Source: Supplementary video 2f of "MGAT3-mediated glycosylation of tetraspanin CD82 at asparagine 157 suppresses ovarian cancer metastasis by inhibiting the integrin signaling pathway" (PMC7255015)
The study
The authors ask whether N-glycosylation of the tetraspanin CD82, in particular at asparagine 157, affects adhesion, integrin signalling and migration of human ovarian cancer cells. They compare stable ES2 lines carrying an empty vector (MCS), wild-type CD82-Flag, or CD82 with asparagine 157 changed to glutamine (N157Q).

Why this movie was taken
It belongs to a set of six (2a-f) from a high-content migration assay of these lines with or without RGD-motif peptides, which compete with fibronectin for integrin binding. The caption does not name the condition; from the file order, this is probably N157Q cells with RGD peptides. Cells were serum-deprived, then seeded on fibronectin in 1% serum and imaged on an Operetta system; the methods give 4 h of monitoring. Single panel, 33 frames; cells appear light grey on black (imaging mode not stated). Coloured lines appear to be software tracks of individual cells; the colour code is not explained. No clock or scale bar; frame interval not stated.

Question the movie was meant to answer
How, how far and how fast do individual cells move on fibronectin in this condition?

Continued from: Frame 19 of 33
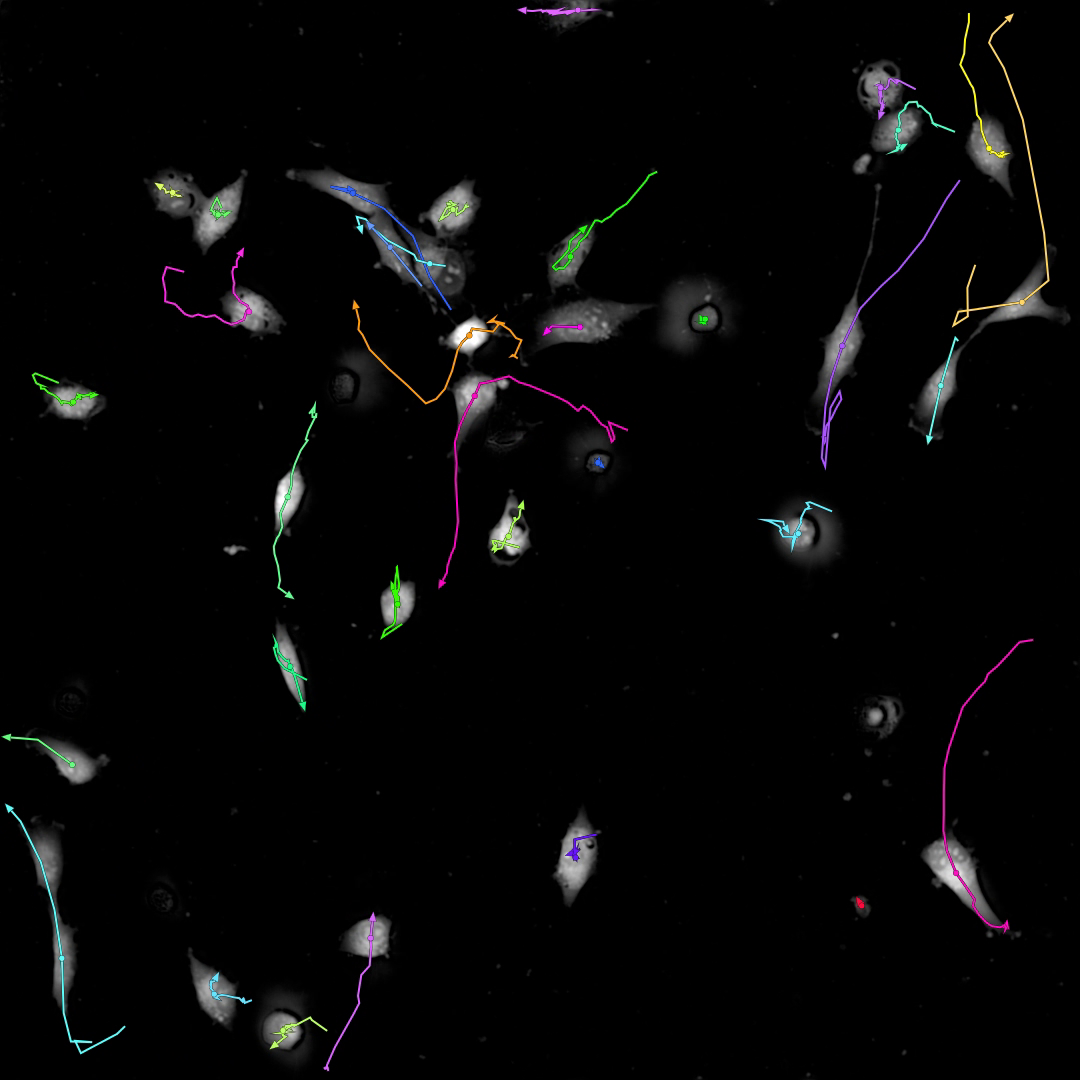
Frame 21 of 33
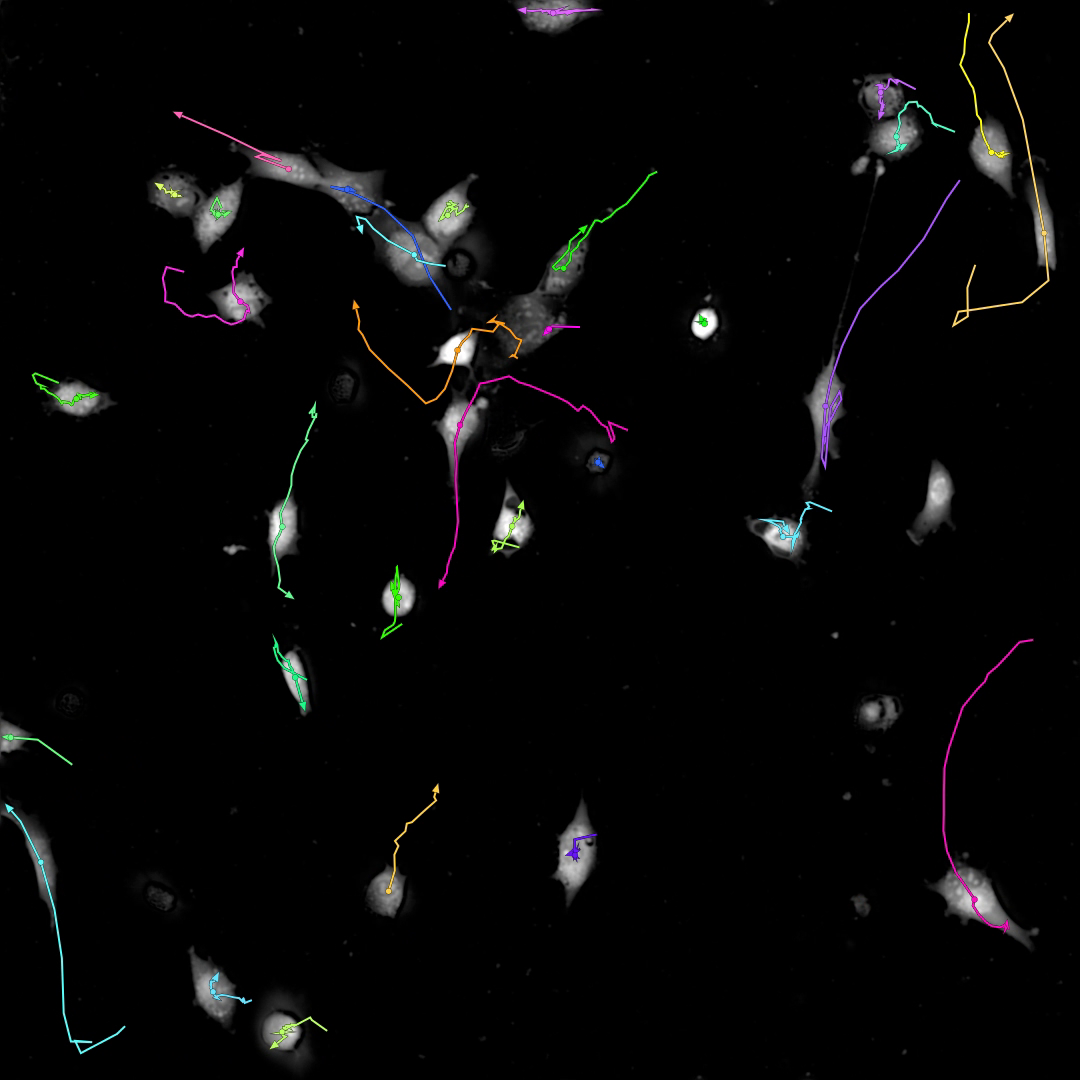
The two daughters finish separating and become independent migrators. Their connecting strand is gone by the next frame, as abscission or mechanical rupture would produce; one daughter elongates and moves up the right edge while the other crawls down. Their opposite traction probably helped part them, and both keep enough grip to move soon after division.

The vacuolated rounded cell on the right re-spreads as one cell, so its rounding was reversible rather than mitotic, and the bright central cell regrows tapered corners as it moves on. Conversely, a short cell below the central cluster contracts into a sphere, its fate still open.

The long-tailed spindle advances until its lower process nears the re-spread cell, while its tail thins further without letting go. In the streaming group, two cells now lead in tandem as the cell behind widens. Their dim neighbour to the right withdraws its far process and broadens toward the bright cell.

The climbing cell near the bottom continues upward despite receiving a new track, so track length understates its persistence.

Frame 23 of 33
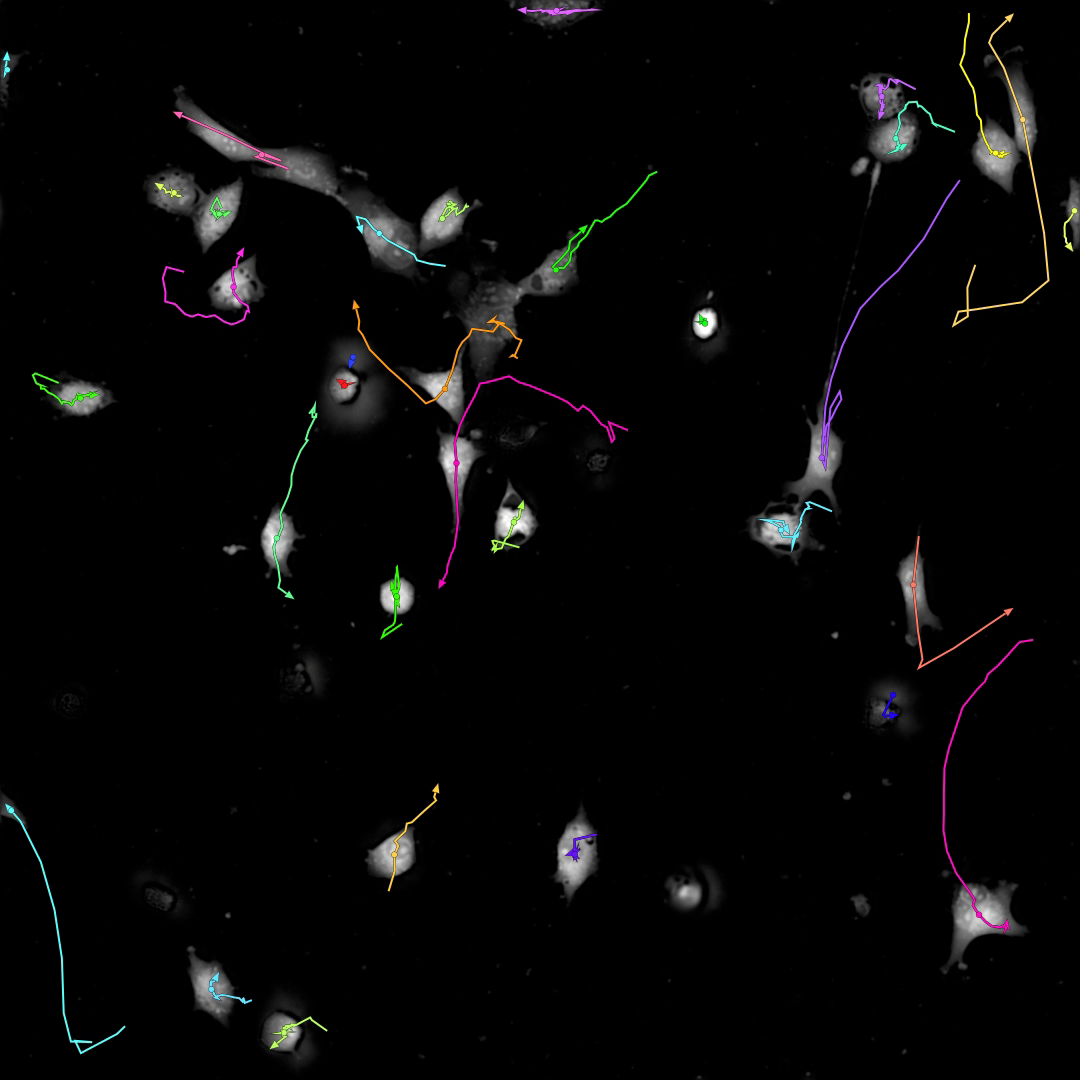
Migration now proceeds through coordinated advance and repeated changes of direction. The streaming cells form a three-cell chain: the leader stretches farther along the diagonal, and the broad third cell elongates toward the one ahead. Contact guidance or following a predecessor's path could explain this, though no adhesive coupling is shown.

The long-tailed spindle reaches the vacuolated cell and spreads a forked front beside it, while its tail still holds. The large lower-right cell withdraws its long process and grows another in a different direction with little net movement, so it is repolarising. The two daughters keep parting: one climbs the right edge while the other travels down about a cell length, so both became effective migrators within a few frames of division.

Adhesion remains variable. The bright central cell flattens into a triangle, so its rounding was reversible. Below the left-central cell, which has been crawling slowly downward, a spindle instead rounds, then leaves a faint speckled remnant, suggesting detachment or death. But a similar faint disc nearby becomes a bright haloed sphere, so focus or drift may also contribute. The sphere below the central cluster stays round.

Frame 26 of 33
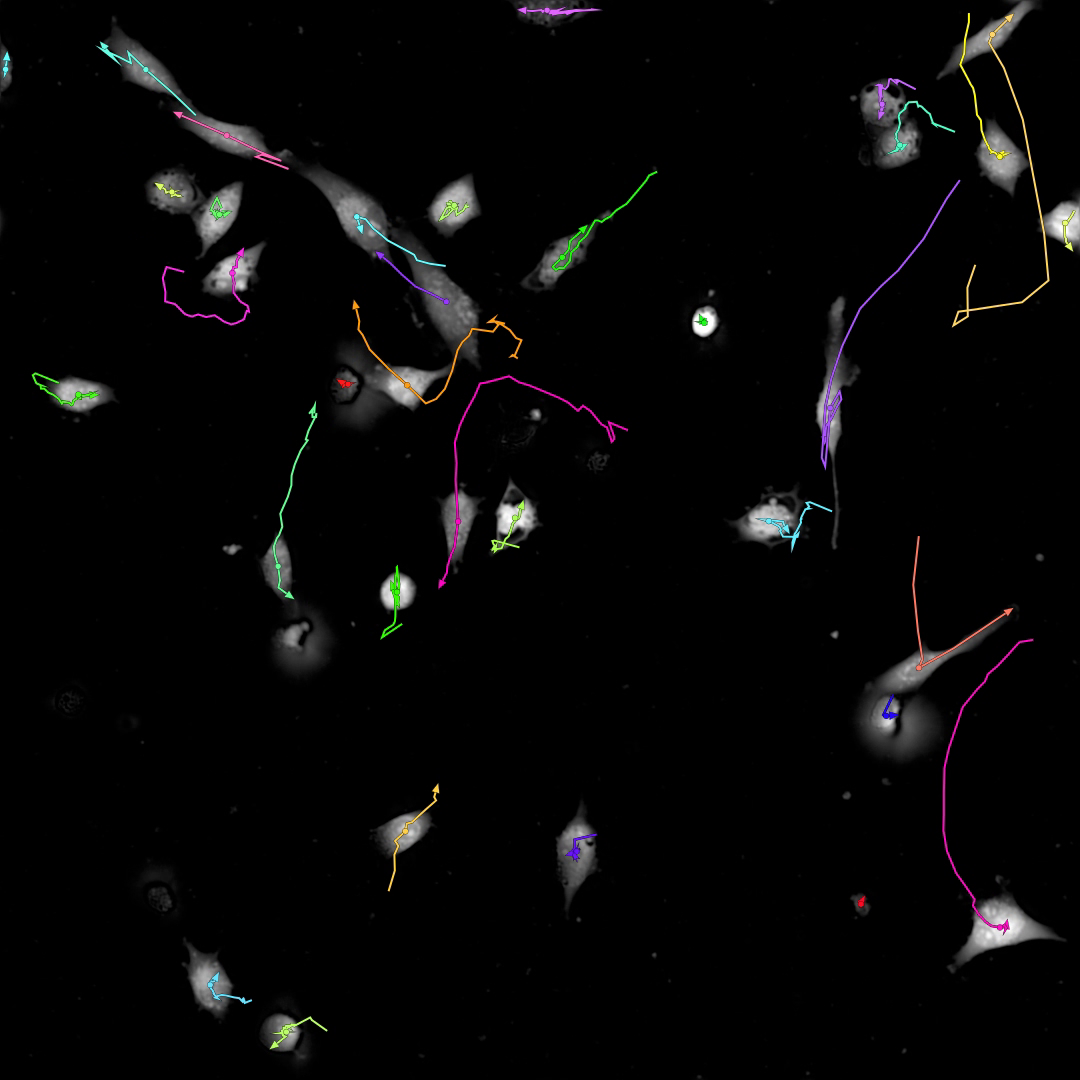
Repolarisation dominates now. The long-tailed spindle finally frees its rear: the stretched tail lets go of its anchor and recoils, the forked front beside the vacuolated cell collapses into a thin process, and the body moves back about a cell length the way it came. Its old polarity is lost and perhaps reversing, probably because contact weakened front protrusion (contact inhibition of locomotion) or because tail release unbalanced its tension.

The descending daughter also turns at a contact. It shortens into a polygon as it nears a haloed loose body, touches it, then re-elongates away from it toward the upper right. The bright central triangle turns away from the cluster, and the left-central cell continues its slow descent.

The chain gains a fourth cell: the dim neighbour leaves the bright cell beside it, elongates along the diagonal and touches the third cell while those ahead advance. This strengthens the case for guidance by predecessors or their path.

The speckled remnant below the left-central cell shifts and becomes bright and haloed, so its fading did not establish death; a loosely attached body changing focus fits better.

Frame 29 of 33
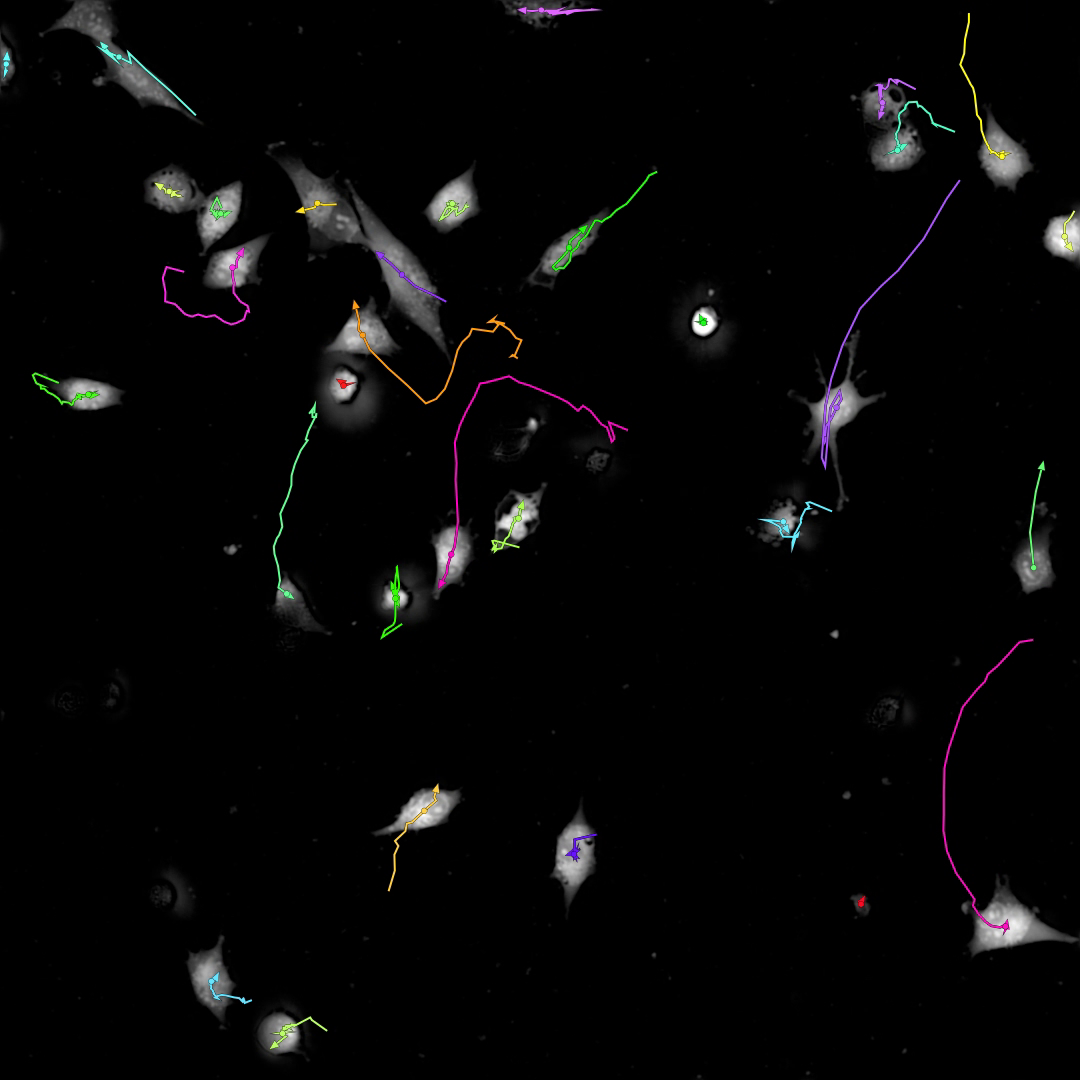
The cell chain is breaking up. The two front cells advance together toward the edge of the field, leaving the third behind, which broadens, puts out several protrusions and shifts only slightly sideways. The fourth catches up and slides along its flank, so any guidance by predecessors is temporary and each cell keeps its own polarity.

The former long-tailed spindle shortens into a star with several thin processes and moves little, so protrusions compete and no new front has become dominant. Beside it, the vacuolated cell abruptly dims and becomes ragged, suggesting detachment or blebbing.

Polarised cells still travel. The daughter that had turned crawls more than a cell length up and right, drawing out a thin fibre toward the loose body it touched, then shortens as its rear catches up. Its sister leaves by the top edge, and the bright central cell climbs as a triangle.

The left-central cell flattens into a faint fan where the haloed body had been, consistent with that body being loose. The central sphere, round since about frame 20, abruptly shrinks and forms surface blebs and a halo without dividing. This could be weakening attachment, or mitotic exit without cleavage.

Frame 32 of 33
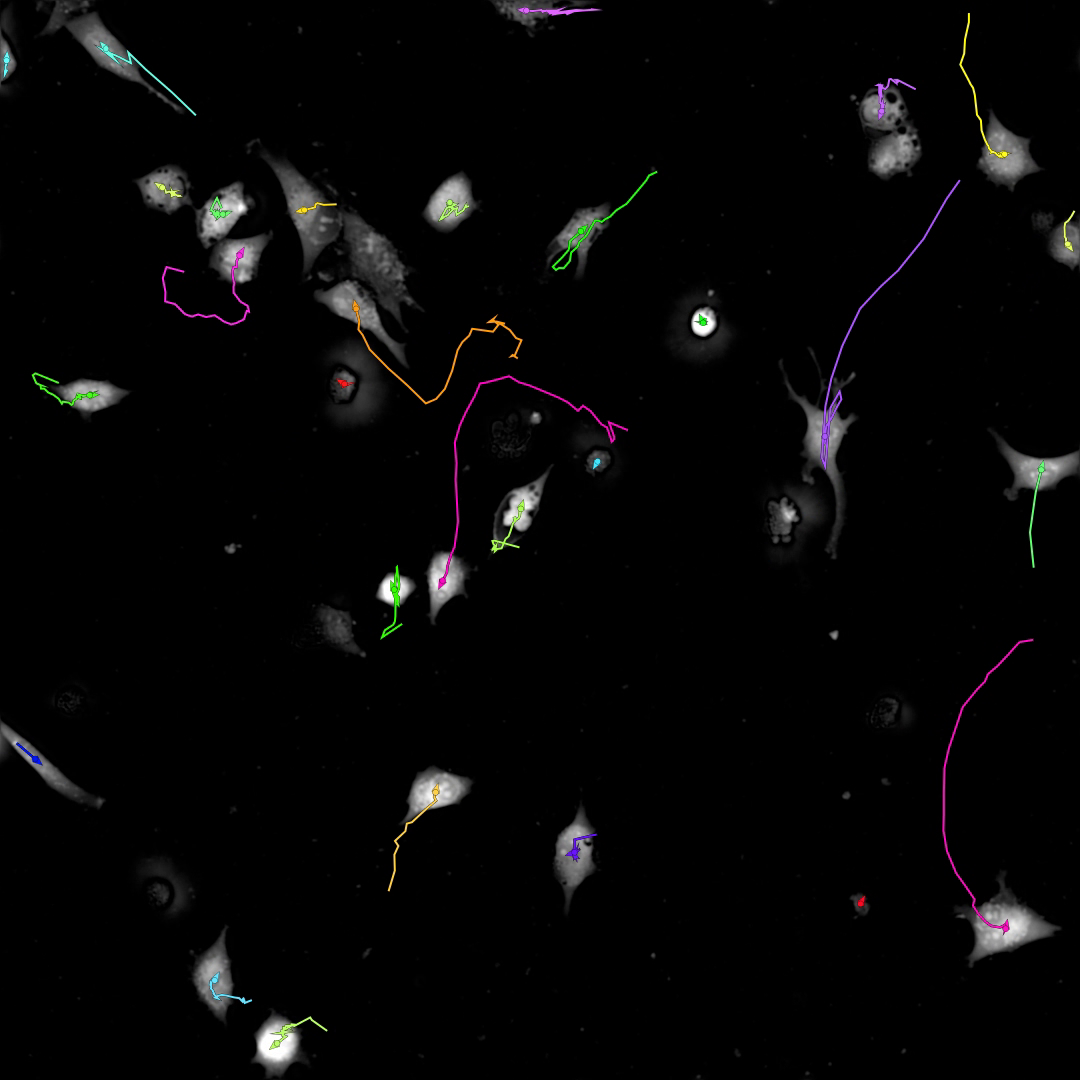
Two weakly held cells regain anchorage while another keeps detaching. The blebbing sphere below the central cluster loses its knobs and spreads into a small polygon without dividing, so its attachment loss was reversible; mitotic exit without cleavage is not excluded. The rounded bottom-edge cell also gains short corners, probably new anchor points. In contrast, the ragged vacuolated cell contracts into a lobed, haloed body, strengthening the case for detachment with blebbing, although death is unproven.

Beside it, the star-shaped cell begins to resolve its competing protrusions: its body moves down a little along a lengthening lower process while thin upper processes trail, so polarity is being re-established.

In the former chain, the fourth cell withdraws its rear and broadens, while the bright central cell elongates along its flank, so contact may be orienting it. The daughter that turned upward climbs the right edge by about another cell length and spreads sideways into a crescent, and a new spindle enters rapidly from the left along its long axis. Motility therefore persists late in the movie, but remains very uneven.

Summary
These ovarian cancer cells move by coupling front protrusion and traction on fibronectin to contraction and rear release. No clock is shown; frame 33 repeats frame 32, and the step from 12 to 13 probably skips one time point, so if the stated 4 h is covered, ordinary steps are about 7.5 min. Cells first settled and spread (frames 1-6), then some polarised and travelled along their long axis (6-16). One upper-right cell rounded, divided and its daughters re-adhered and parted (16-21); one daughter later turned at a contact and climbed back (24-32). A bottom-edge cell probably also divided (10-13). Cells streamed in file from the central cluster (13-26), then the chain broke up by 29. A spindle drew out a long tail, anchored until about 24; it then recoiled, lost its dominant front and began to repolarise by 32. Throughout, other cells stayed put, rounded and re-spread, or became ragged or faint, suggesting detachment or death. Integrin anchorage was probably adequate for travel but uneven between cells; the movie shows neither integrins, CD82 glycans nor RGD peptide directly.

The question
The movie answers this partly. Movement is mostly crawling by elongated cells, with pauses and turns, and it is very uneven. The central track cell and the large right-hand cell each end roughly three to four cell lengths from their start; the latter covers most of this by 19, then mainly repolarises. The spindle near the bottom centre and several vacuolated cells barely move. A typical cell shifts less than a tenth of its length per frame. Absolute speed needs the missing scale and interval. The first step is field shift, tracks break or restart, and loose bodies are tracked too. In the companion field that file order suggests is N157Q without peptide (2c), cells are longer and move about four times farther per frame, while the other two probable RGD fields (2d, 2e) are as slow as this one. This agrees with RGD peptide slowing N157Q cells, but conditions are inferred and each is a single field.

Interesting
First, rounding is often reversible: the vacuolated right-hand cell is round at 18-20 and spread by 21, and the sphere below the central cluster re-spreads by 32. The recovery need not last; that vacuolated cell is ragged by 29. Partial adhesion loss can itself trigger contractile rounding in other cells (PMC10165398), and brief excess of contraction over weak integrin grip is a guess here. The reversal is clear, the cause uncertain. Paxillin imaging with low-dose myosin inhibition, with and without RGD, would test it.

Second, vacuolated cells tend to stay near their origin, and in the touching upper-right pair one cell has large vacuoles from about frame 9 and its partner gains several by 32. Macropinosomes, swollen endolysosomes or lipid droplets are possible, perhaps reflecting stress or altered integrin trafficking. The association is weak to moderate: few cells, and a spotted cell at upper left does travel. Dextran uptake, LysoTracker, lipid dye and per-cell speed would separate these.

Third, cells follow one another in a temporary chain (13-26), which could reflect contact guidance or a deposited matrix path. The alignment is clear, the mechanism unknown, and it is a single example. Cadherin blocking, labelled fibronectin and comparison with randomised tracks would test it.

